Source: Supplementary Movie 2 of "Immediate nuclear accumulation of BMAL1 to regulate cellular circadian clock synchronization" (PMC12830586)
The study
The authors use cultured mouse NIH-3T3 fibroblasts to ask how clock proteins respond when cells receive a cue that synchronizes their circadian clocks, using immunostaining, live imaging, biochemistry and simulation.

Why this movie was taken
It follows BMAL1 in the same living cells after 100 nM dexamethasone (Dex), a glucocorticoid that synchronizes clocks; companion movies show unstimulated and EGF-treated cells. The cells lack their own BMAL1 (CRISPR knockout) and stably express BMAL1 fused to the monomeric yellow fluorescent protein mVenus through linker A, driven by a mouse Bmal1 promoter. Single greyscale panel, brighter meaning more reporter. The cells also carry a nuclear marker, H2B-mKate2, imaged in a separate channel that does not appear to be shown. Widefield epifluorescence, 20x objective, one image every 3 min; the printed clock runs from 0 to 177 min. Times in the paper are given after stimulation, but whether the first frame precedes Dex addition is not stated. No scale bar in the frames.

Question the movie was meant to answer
Does the distribution of BMAL1 within individual cells change over time after Dex, and if so how, when and in which cells?

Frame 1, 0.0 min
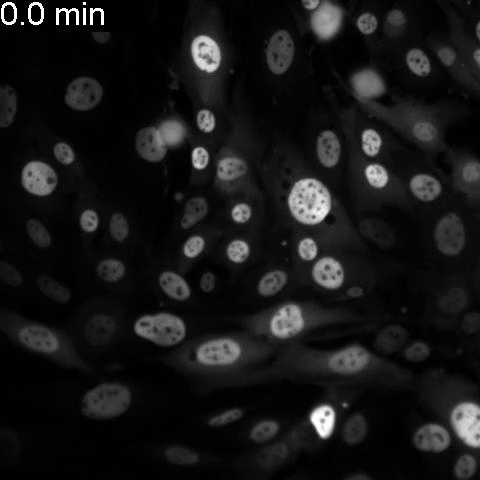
These mouse fibroblasts lack their own BMAL1 and rely on BMAL1-mVenus, so the signal reports where their only BMAL1 resides. In other work, BMAL1 pairs with CLOCK, shuttles between cytoplasm and nucleus, and activates E-box genes including Per and Cry, whose products feed back to repress the pair over about a day. Dex activates the glucocorticoid receptor, which induces Per1 quickly and aligns clocks across cells. The experiment asks whether BMAL1 itself also redistributes within hours, by altered import, export, turnover or binding.

At clock zero, which may or may not precede Dex, BMAL1 is predominantly nuclear in most cells. It fills the nucleoplasm but is depleted from discrete islands, probably nucleoli, with some perhaps compact chromocentres. The balance already varies: several spindle-shaped cells in the lower centre and a spread cell at upper right hold clear cytoplasmic BMAL1, the latter with only modest nuclear enrichment. Total levels also differ widely, probably reflecting variable transgene expression and perhaps unsynchronized clock phases; one very large, bright nucleus may be polyploid. A few rounded cells carry diffuse signal without a distinguishable nucleus; they could be mitotic or detaching, and lie out of focus, so their BMAL1 localization cannot be judged.

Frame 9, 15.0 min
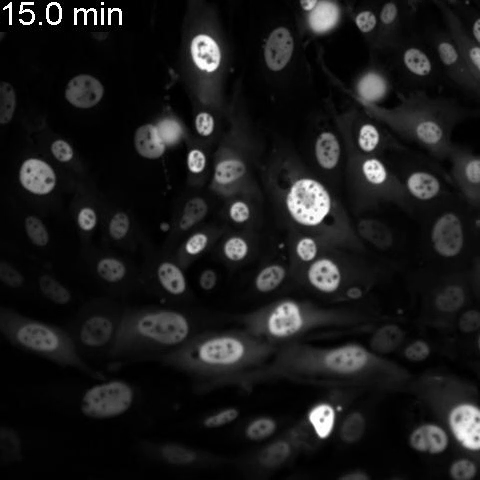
BMAL1 abruptly redistributes from nucleus to cytoplasm in a cell among the lower spindle-shaped fibroblasts. Its large, lobed nucleus holds nearly all its BMAL1 through 12 min, but within the next 3-min interval loses over a quarter of its signal, and the dark cytoplasm brightens first on one side of the nucleus. The summed signal around the cell barely changes, so BMAL1 relocates rather than being made or destroyed. The nucleus keeps its outline and BMAL1-poor islands, arguing against mitosis. A burst of regulated export is possible, but filling from one side fits a local opening, such as a transient nuclear-envelope rupture, at least as well. A fainter cell near the bottom does the same by 3 min, and a nucleus beside the very bright compact one dims modestly at 12 min.

Elsewhere the direction reverses: the spread cell at upper right, its neighbours and a bottom spindle cell gradually gain nuclear BMAL1, probably by re-import. The whole field brightens after the first frame, so only gains relative to cytoplasm count. Their mixed state at clock zero may be recovery from an earlier exit. Most other cells stay nuclear, so these shifts are individual, and their dependence on Dex is not established here.

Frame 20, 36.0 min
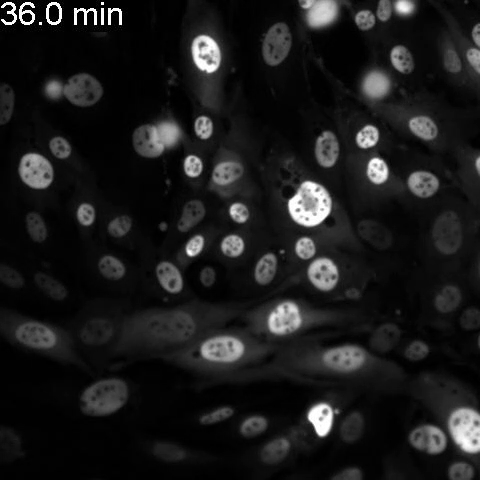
BMAL1 keeps leaving the nucleus of the lobed spindle-shaped fibroblast: nuclear signal falls mostly by about 21 min, then levels only slightly above the cytoplasm, with nucleolus-like gaps still visible. The step at 15 min was thus the start of a longer shift. Sustained export, blocked import or a persistent leak could hold this state. Rupture is not excluded by it: in lamin-A/C-deficient mouse fibroblasts, ruptured nuclei regain half their signal only after about an hour in the slower group [PMC4962089].

Two more nuclei release BMAL1. The large oval nucleus at the right loses about a third of its signal between 18 and 24 min, and one upper-right nucleus falls sharply at 36 min as cytoplasm at one pole of it brightens first. The faint spindle cell left of the lobed one dims slightly. Meanwhile, the spread upper-right cell continues to re-concentrate BMAL1 in its nucleus while its cytoplasm clears. Opposite movements among nearby cells argue against a uniform response to Dex so far.

The giant cell gains more BMAL1-free vesicles, perhaps vacuoles or macropinosomes. One indents its nucleus, yet BMAL1 stays inside, so deformation alone does not release it.

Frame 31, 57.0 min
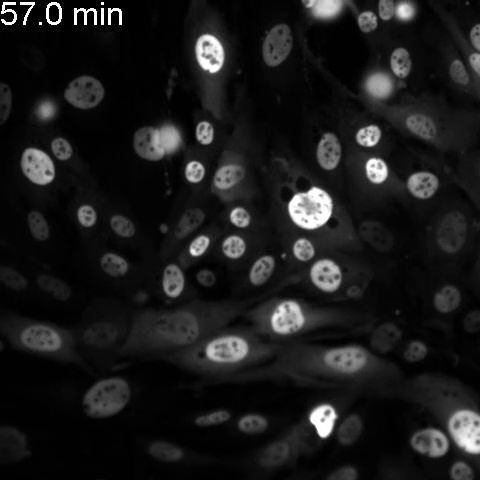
BMAL1 leaves the nucleus a second time in the spread upper-right fibroblast. Its nucleus stays bright through 51 min, then at 54 min a plume of BMAL1 appears in the cytoplasm at one pole while the nearest part of the nucleus dims; by 57 min the signal has spread through the cytoplasm and the nucleus has lost over 40%. Having re-concentrated BMAL1 earlier, this cell shows that exit is reversible and can recur, with slow return and fast release. Outflow from a single point is hard to explain by export through pores all around the nucleus and favours a local envelope rupture with repair, known in other cultured cells, though no rupture marker is shown.

Two distant cells release at almost the same moment, at 57 min: the bottom spindle cell left of the very bright compact nucleus, which had refilled since clock zero, and a nucleus left of centre. Three coincident exits could be chance. Conversely, the upper-right nucleus that had faded regains BMAL1, as does the faint bottom cell that released it at about 3 min. The lobed spindle cell remains mixed after about 40 min.

Most nuclei still hold BMAL1, so any Dex effect is not population-wide. The giant cell's vacuoles enlarge, probably by fusion, and indent its nucleus further without releasing BMAL1.

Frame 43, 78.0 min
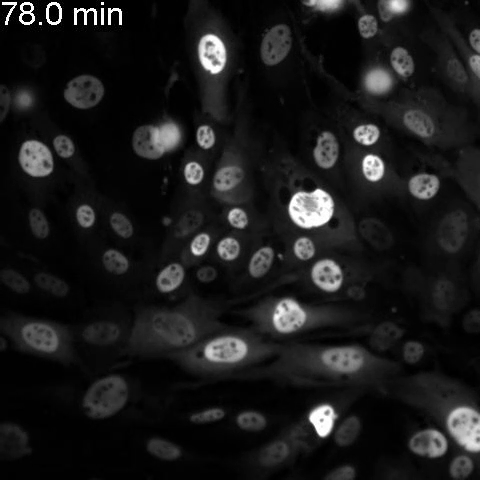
BMAL1 leaves the nucleus of another cell, near the right margin below the large oval nucleus that dimmed earlier. This nucleus had brightened steadily since clock zero; after 57 min it loses about 40% of its signal by 72 min, while the faint cytoplasm around it brightens by about half. Its contour and BMAL1-poor spots remain, so relocation fits better than division; with the cytoplasm this faint, some BMAL1 degradation cannot be excluded.

The upper-right nucleus that had regained BMAL1 falls again within one interval at 72 min, 36 min after its previous exit, so release recurs in a second cell. A large oval nucleus at lower left also begins to dim, more gradually, from about 75 min. Return continues elsewhere: the faint spindle cell left of the lobed one shows a clearer nucleus against its cytoplasm, and the bottom cells brighten, suggesting net re-import. The nucleus left of centre fades further, and the lobed cell stays mixed after about an hour, so recovery times vary widely.

Most nuclei still retain BMAL1. These staggered, repeated shifts are set cell by cell rather than by one synchronous response to Dex; changing transport or repeated envelope rupture and repair could each produce them.

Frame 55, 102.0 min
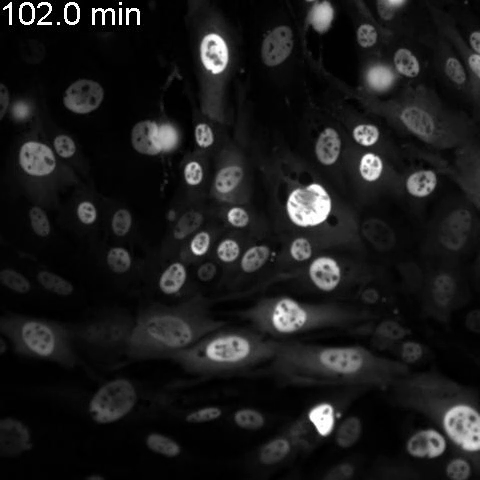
BMAL1 leaves the faint spindle fibroblast's nucleus again: having regained a clear nuclear signal by about 80 min, this cell, left of the lobed one, loses it at 87–90 min, and by 102 min its nucleus is barely distinguishable from its cytoplasm. The spread upper-right cell, partly refilled by 84 min, slips at 87 min and begins another exit at 102 min. The bright nucleus at the far left also loses a fifth of its signal within one interval at 102 min as weak signal appears on one side of it, a first, partial exit. A nucleus at the bottom edge fades, and the large oval nucleus at lower left stays reduced.

Return proceeds in parallel. The dim upper-right nucleus brightens again, as do the two bottom cells' nuclei, while those left of centre and near the right margin recover only slightly. Recovery without a matching rise in overall brightness favours re-import over new synthesis and makes wholesale BMAL1 degradation less likely. The lobed cell's nucleus stands out only a little more.

Most nuclei still retain BMAL1, so cells continue to cycle individually, releasing abruptly and refilling slowly. Repeated recovery with intact contours fits reversible transport, but equally envelope rupture and repair.

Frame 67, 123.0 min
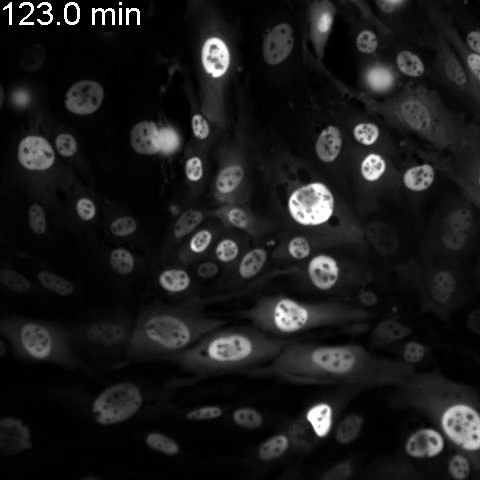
BMAL1 now leaves the nucleus of a small fibroblast just left of the giant cell. Its nucleus holds nearly all the signal through 111 min, but by 114 min it has lost over a quarter and the cytoplasm, with its tapering processes, is visible; the signal over the whole cell stays the same, so this is relocation. The nuclear outline and BMAL1-poor spots persist, and neighbours within a cell's width stay strongly nuclear, so the trigger is probably internal rather than a local shared cue.

The upper-right nucleus that repeatedly faded and recovered dims again at 111 min, its third release, after gaps of 36 and 39 min. Three events are too few to call this an oscillator, and repeated rupture and repair would also recur in one susceptible nucleus. An elongated nucleus at the left releases part of its BMAL1 at 114 min. The spread upper-right cell falls to its lowest nuclear level near 108 min, then starts to refill.

Return is slower: the nucleus left of centre has regained only about a third of its loss after an hour, while the lobed cell gains modest nuclear contrast.

One rounded cell at the top spreads from about 108 min, revealing central, probably nuclear, BMAL1; it was rounded but not lost, perhaps reattaching or finishing division.

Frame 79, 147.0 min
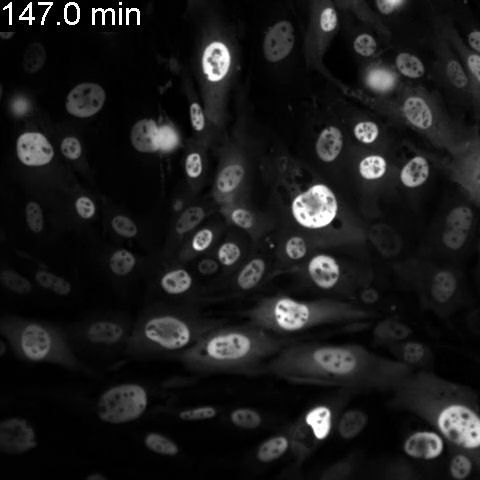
BMAL1 return now dominates: several cells that released it earlier rebuild nuclear pools together. The spread upper-right fibroblast, at its lowest near 108 min, has almost doubled its nuclear signal by 147 min. The lobed spindle cell finally recovers strong nuclear contrast as its cytoplasm dims, about two hours after its exit began, so even that prolonged state was reversible. The faint spindle cell to its left, the large oval nucleus at the right, the cell below it, the large nucleus at lower left and the bottom spindle cell also gain nuclear signal. Matched cytoplasmic loss in the clearest cases favours re-import over synthesis.

The small fibroblast beside the giant cell is partly refilled within about 30 min, so the low-nuclear state lasts very different times, set by each cell's import balance or by the severity and repair of a leak.

Release has not ceased. The upper-right nucleus that has released repeatedly drops a fourth time at 126 min, only 15 min after its last fall, which argues against a regular rhythm; a small nucleus right of the lower-right spindle cell dims at about 135 min. No further clear exit follows to 147 min, so the apparent wave of return is partly a lull in release. It could be a delayed Dex effect or chance overlap of individual cycles.

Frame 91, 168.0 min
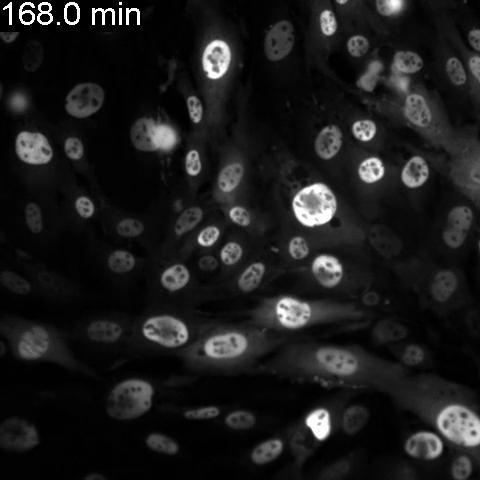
A rounded fibroblast at upper right, probably mitotic, completes its split: the out-of-focus cell elongates by about 144 min and pinches in two by 153 min, and its two halves separate and begin to flatten. It had been round since early in the recording, over two hours, unusually long for mitosis, which is completed in under an hour in other mammalian cells [PMC10620154], so a delayed division is likely. No nuclear BMAL1 pool is resolved before the split or in either daughter, as expected once the envelope breaks down, although blur limits this. The process looks unlike the interphase exits, in which nuclear outlines persist.

Return continues. The lobed spindle cell keeps concentrating BMAL1 as its cytoplasm clears, the small fibroblast beside the giant cell has regained less than half of its loss about 50 min after exit, and the repeatedly fading nucleus at upper right brightens.

Yet release resumes. An elongated nucleus at the left loses over half its signal within 3–6 min at about 159 min, while its neighbour barely changes. The spread upper-right cell, strongly nuclear again by 162 min, loses BMAL1 once more at 165–168 min as its cytoplasm brightens. The spindle cell at the far left looks striated, perhaps folded, but its nuclear contrast is steady in this interval. Exits therefore remain cell-specific late in the recording.

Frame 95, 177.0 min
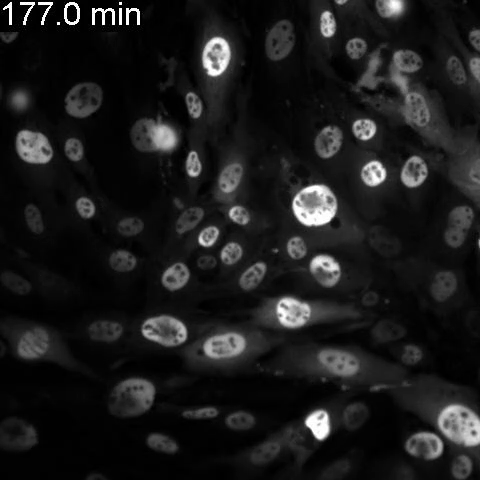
BMAL1 abruptly leaves the nucleus of the bottom spindle fibroblast, just left of the very bright, compact nucleus, for a second time: this cell also released it at 57 min and then refilled over about 90 min. The nucleus holds nearly all its BMAL1 at 168 min. By 171 min it has lost about 40% while the elongated cytoplasm fills, most strongly beyond one end of the nucleus, and it stays low through 177 min. The nuclear outline and BMAL1-poor spots persist and the signal over the whole cell is conserved, so this is relocation rather than division or degradation. Fast regulated export or transient envelope rupture could each do this. A very faint nucleus at upper left nearly disappears from 171 min, and the upper-right nucleus that has cycled repeatedly dims again. The spread upper-right cell stays in its low-nuclear state.

The probable mitotic daughters at upper right spread further, extending irregular, ruffled margins as they re-adhere, but neither yet shows a distinct nuclear BMAL1 pool.

Most other cells barely change, including the refilled lobed spindle cell. Three hours in, BMAL1 therefore still switches cell by cell, with exit faster than return. Whether Dex alters how often this happens requires comparison with unstimulated cells.

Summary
BMAL1-mVenus, the only BMAL1 in these fibroblasts, is mostly nuclear, but its location is dynamic and set cell by cell. At intervals one nucleus loses BMAL1 while its cytoplasm fills, often within 3–6 min, then usually rebuilds its pool over tens of minutes. Summed signal over the clearest cells stays constant, and nuclear outlines and BMAL1-poor islands persist, so BMAL1 relocates rather than being made or destroyed. In some exits the cytoplasm fills first at one side of the nucleus, which favours a local envelope opening over export at all pores.

The lobed spindle cell released BMAL1 at 15 min, stayed mixed for about two hours and had largely refilled by 165 min. The spread upper-right cell was mixed at 0, nuclear by 36, released at 54–57, fell further near 108, was nuclear again by 162 and released at 168 min. The bottom spindle cell refilled from 0, released at 57, refilled and released at 171 min. Releases lulled from about 138 to 155 min while many cells refilled. Separately, a long-rounded cell divided by about 153 min with no nuclear pool resolved. Most nuclei kept BMAL1 at any one time.

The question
Yes: BMAL1 redistributes within individual cells, in both directions and often repeatedly. Comparing 0, 36, 57, 102, 147 and 177 min shows this best. Only a minority switch at a time, without a shared start. No population-wide shift appears: the typical nucleus-to-cytoplasm ratio slips only from roughly 4.5 to 3.9.

The movie answers how, when and in which cells BMAL1 moves, but not whether Dex causes it. In the companion unstimulated movie the same fast exits and slow returns occur, so they do not need Dex. Abrupt nuclear falls of at least a fifth number about 20 among some 87 nuclei here and 8 among some 80 unstimulated. More exits with Dex is therefore possible, but with one field each, different starting ratios and an unknown addition time, it is not shown.

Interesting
1. BMAL1 exits faster than it returns, and one upper-right nucleus fell at 36, 72, 111, 126 and about 174 min: recurrent but not rhythmic. A one-sided plume at 54 min in the spread cell, abrupt drops and slow recovery resemble nuclear-envelope rupture and repair, in which half-recovery averages about 13 or 67 min in fast and slow groups of lamin-deficient fibroblasts [PMC4962089]. Regulated export remains possible: BMAL1 export uses CRM1 [PMC6347605], and YAP makes rapid nuclear exits with return over 0.5–2 h [PMC7486942]. The asymmetry is sure; rupture is probable in the plume-like cases, unproven elsewhere. Test with an inert NLS-tagged fluorescent protein, a rupture sensor (BAF or cGAS) and leptomycin B.

2. Vacuoles indented the giant cell's nucleus at 36 and 102 min, yet its cytoplasm did not brighten appreciably; by 177 min the nucleus was round again. Deformation alone is thus insufficient in this cell, though it may be an atypical, polyploid one, and its nuclear signal is partly clipped. I am confident of the indentation. Test by confining cells while imaging BMAL1 and lamin.

3. The large oval nucleus at the right became constricted by 147 min as it regained BMAL1, and the far-left spindle nucleus became striated late, after most of its modest contrast loss. Nuclear mechanics might accompany transport changes, or this may be coincidence; confidence is low. Test by scoring H2B shape against BMAL1 ratios.

